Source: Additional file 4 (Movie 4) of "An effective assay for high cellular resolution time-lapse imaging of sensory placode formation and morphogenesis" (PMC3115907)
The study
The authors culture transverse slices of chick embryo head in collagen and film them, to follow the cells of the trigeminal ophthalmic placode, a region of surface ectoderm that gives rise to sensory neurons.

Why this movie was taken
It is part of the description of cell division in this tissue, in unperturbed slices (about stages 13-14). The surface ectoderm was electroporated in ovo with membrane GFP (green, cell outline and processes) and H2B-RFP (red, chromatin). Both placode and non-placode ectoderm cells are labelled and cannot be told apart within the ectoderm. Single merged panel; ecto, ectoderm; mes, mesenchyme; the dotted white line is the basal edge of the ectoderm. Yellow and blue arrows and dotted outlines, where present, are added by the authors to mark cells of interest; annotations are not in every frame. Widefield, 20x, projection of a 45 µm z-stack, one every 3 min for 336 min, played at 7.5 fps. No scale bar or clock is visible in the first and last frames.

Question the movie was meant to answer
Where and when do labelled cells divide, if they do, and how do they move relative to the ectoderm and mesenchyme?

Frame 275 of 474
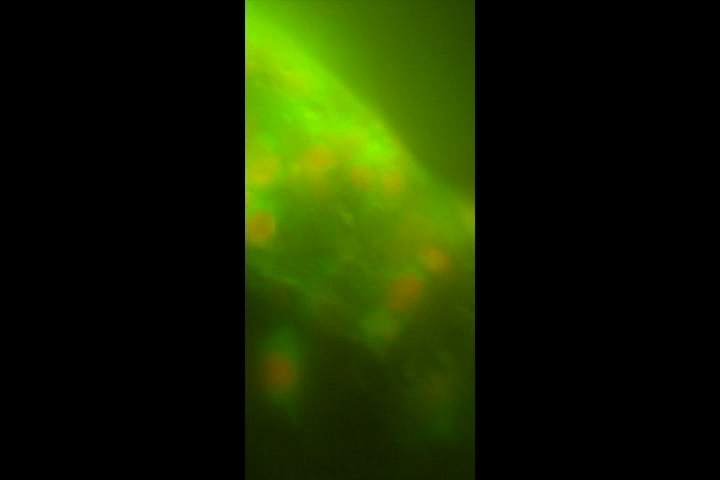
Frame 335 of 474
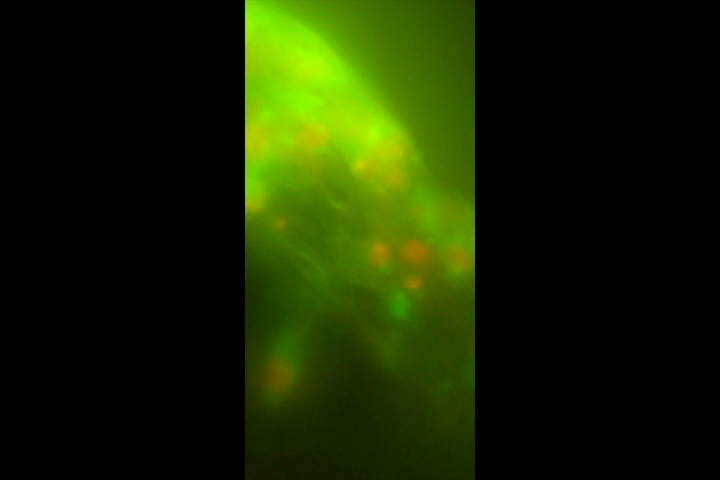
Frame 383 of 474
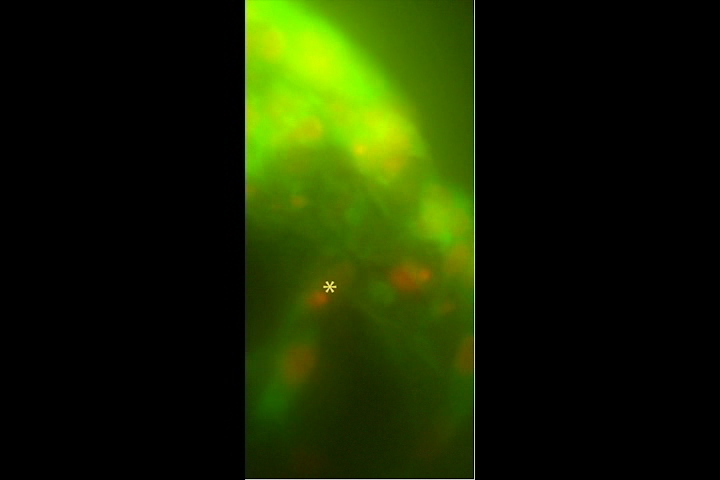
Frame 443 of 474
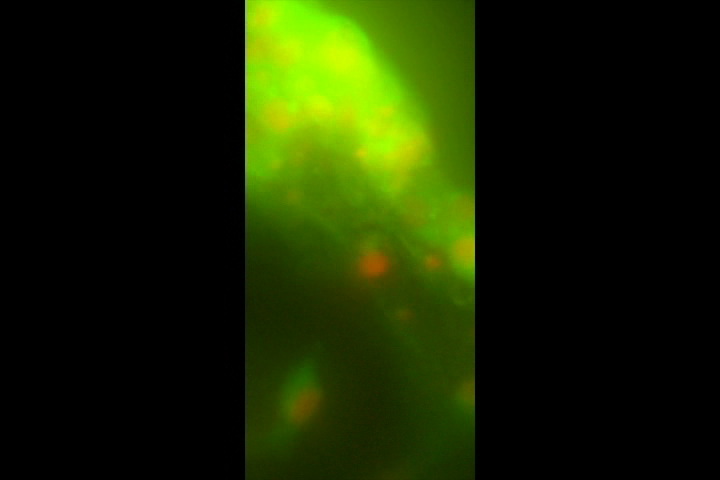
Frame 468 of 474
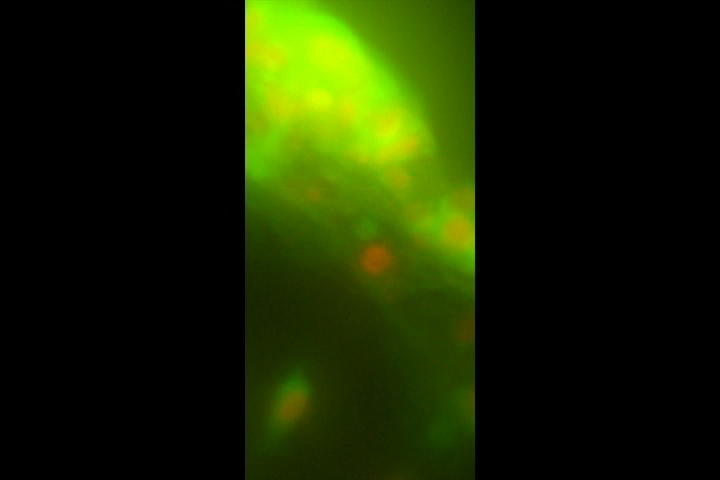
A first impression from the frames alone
A migrating cell carries a compact bright chromatin body ahead of a dim nucleus. Seen: a small, bright H2B-RFP body and a broader dim body travel together through the basal gap, bright part first, then pass the first leaving cell. The compact part does not relax promptly after emerging. Established: a nucleus deformed in a constriction usually regains its shape, whereas condensed apoptotic chromatin stays compact and neighbouring epithelial or neural cells can engulf debris. Inference: a living cell may export a dying neighbour's remains, or may carry a micronucleus from an abnormal division. Two closely following cells are also possible.

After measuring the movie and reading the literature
Migrating young neuron carries a compact chromatin lump
In one filmed slice, one cell leaving the chick placode travels for about an hour with a small, very bright lump of chromatin just ahead of its own dim nucleus, apparently inside one cell outline; the lump may come from a dying neighbour, but that origin was not tested.

What could not be tested comes first. Cell death, engulfment, separate origin and enclosure in depth need markers or single z-planes that were not released. What follows is one cell in one slice.

A cell that squeezes out of the trigeminal placode in movie 4 has two chromatin bodies: a small, bright one in front and a larger, dim nucleus behind. The observation is real. In the red-only copy, the dim nucleus is rounded before the gap, becomes a rod while passing it and bends around the first leaving cell; the bright body stays compact and ahead. The compact body exists before the gap, so the gap did not make it.

The best evidence lies in movie 7, an overlapping field of the same slice. Image matching (correlation 0.945) does not fix lag or scale sharply, but it predicts where the departing body should appear, and it is within 15 pixels at 4 of 4 time points. There the GFP shows what looks like one bipolar cell with a leading process, the dim nucleus in its soma and the bright body at the neck of the process. The pair is clear for about 63 minutes. The body is about 2-3 times brighter than the nucleus in movie 5 and 3.3-4.2 times in movie 7, where the method overstates it; later values fall to 2.3-3.1. The first reader's key test, one outline or two, favours one, within the limits of a projection.

Traced back by eye, the body comes from the cell the authors mark as dividing before ingression. After frame 279 its chromatin forms unequal clumps beside a bright GFP ball without visible chromatin. That resembles death or a failed mitosis (inference). A clump then lies against a dim cell and leaves with it, though the moment of entry is not resolved. I favour an engulfed remnant, at about even odds. A micronucleus and a corpse stuck outside remain possible; another compact body in movie 7 travels beside cells without an outline, which speaks for the latter.

The paper pictures the cell in Fig 2C and, under an unexplained arrowhead, in Fig 3A, but I found no mention of the second body or of cell death. Engulfment by ordinary cells is well known, so this would be a new setting for a known behaviour. No independent slice repeats it (0 of 5 movies), and stress from culture or electroporation may contribute. The practical point is a caution about this one example of division before delamination.

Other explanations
Micronucleus or mis-segregated chromatin of the same cell after an abnormal division: 0.25. For: the authors mark a division at f307, unequal clumps appear. Against: high brightness; the dim nucleus comes into view separately; similar fragments lie free in the tissue.
Corpse stuck to the outside of the migrating cell: 0.15. For: 2D projection, and the S7 f62-90 body rides beside cells without an outline. Against: position at the neck of the leading process, in line with the nucleus, through the gap and for about 63 min.
Two cells in file: 0.06. Against: one outline with one leading process in S7; no separate soma for the compact body.
One nucleus deformed by the gap: 0.03. Against: the compact part exists before the gap and persists at least 36 min after it.
Annotation, compression or repeated-frame artefact: 0.01. Seen in separately encoded movies 4, 5 and 7.

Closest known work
Nearest opened: PMC6695441 (passages): 21 of 21 normal tissue cell lines engulf dead cells; one legend describes an engulfed round cell beside a crescent-shaped compressed nucleus. Same: non-professional engulfment. Differs: cultured lines and adult tissue, necrotic cells. Left as new, if the reading is right: a delaminating placodal cell carrying such a body through the basal gap while migrating (one cell).
PMC3115907 (opened): same cell, pictured and read as division then ingression; the compact body is not mentioned.
PMC8085119 (abstract only): blastomeres engulf apoptotic neighbours; not migrating.
PMC11390485 (abstract only): hair-follicle stem cells clear corpses; non-motile.
PMC9674339 (abstract only): microglia engulf apoptotic neurons; professional phagocytes.
From memory only, not opened and not found by search: migratory neural crest cells, DCX-positive neuroblasts and satellite glial precursors said to engulf dead cells. If so, little is new beyond the cell type. Four searches found none about placodal cells in the open subset.

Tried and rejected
Automatic axis search for the dim nucleus failed where asterisks or the first leaving cell lie close by (f453, 478, 483, 503); not used. Low-percentile background failed at the black border; only isolated peaks are quoted. S7 core area and summed brightness after f105 vary with focus and masks, so no degradation of the body is claimed. An earlier remark that a second clump shrinks was dropped: its half-height area varies between about 80 and 155 px without a steady trend while isolated. A 72-min duration was narrowed to 63 min, because the dim nucleus is not clear before S5 f463. The S7 f62-90 body was rejected as a repeat: no enclosing outline. A faint green loop around the body at S7 f101-103 is too weak to count. No scale in micrometres was derived.

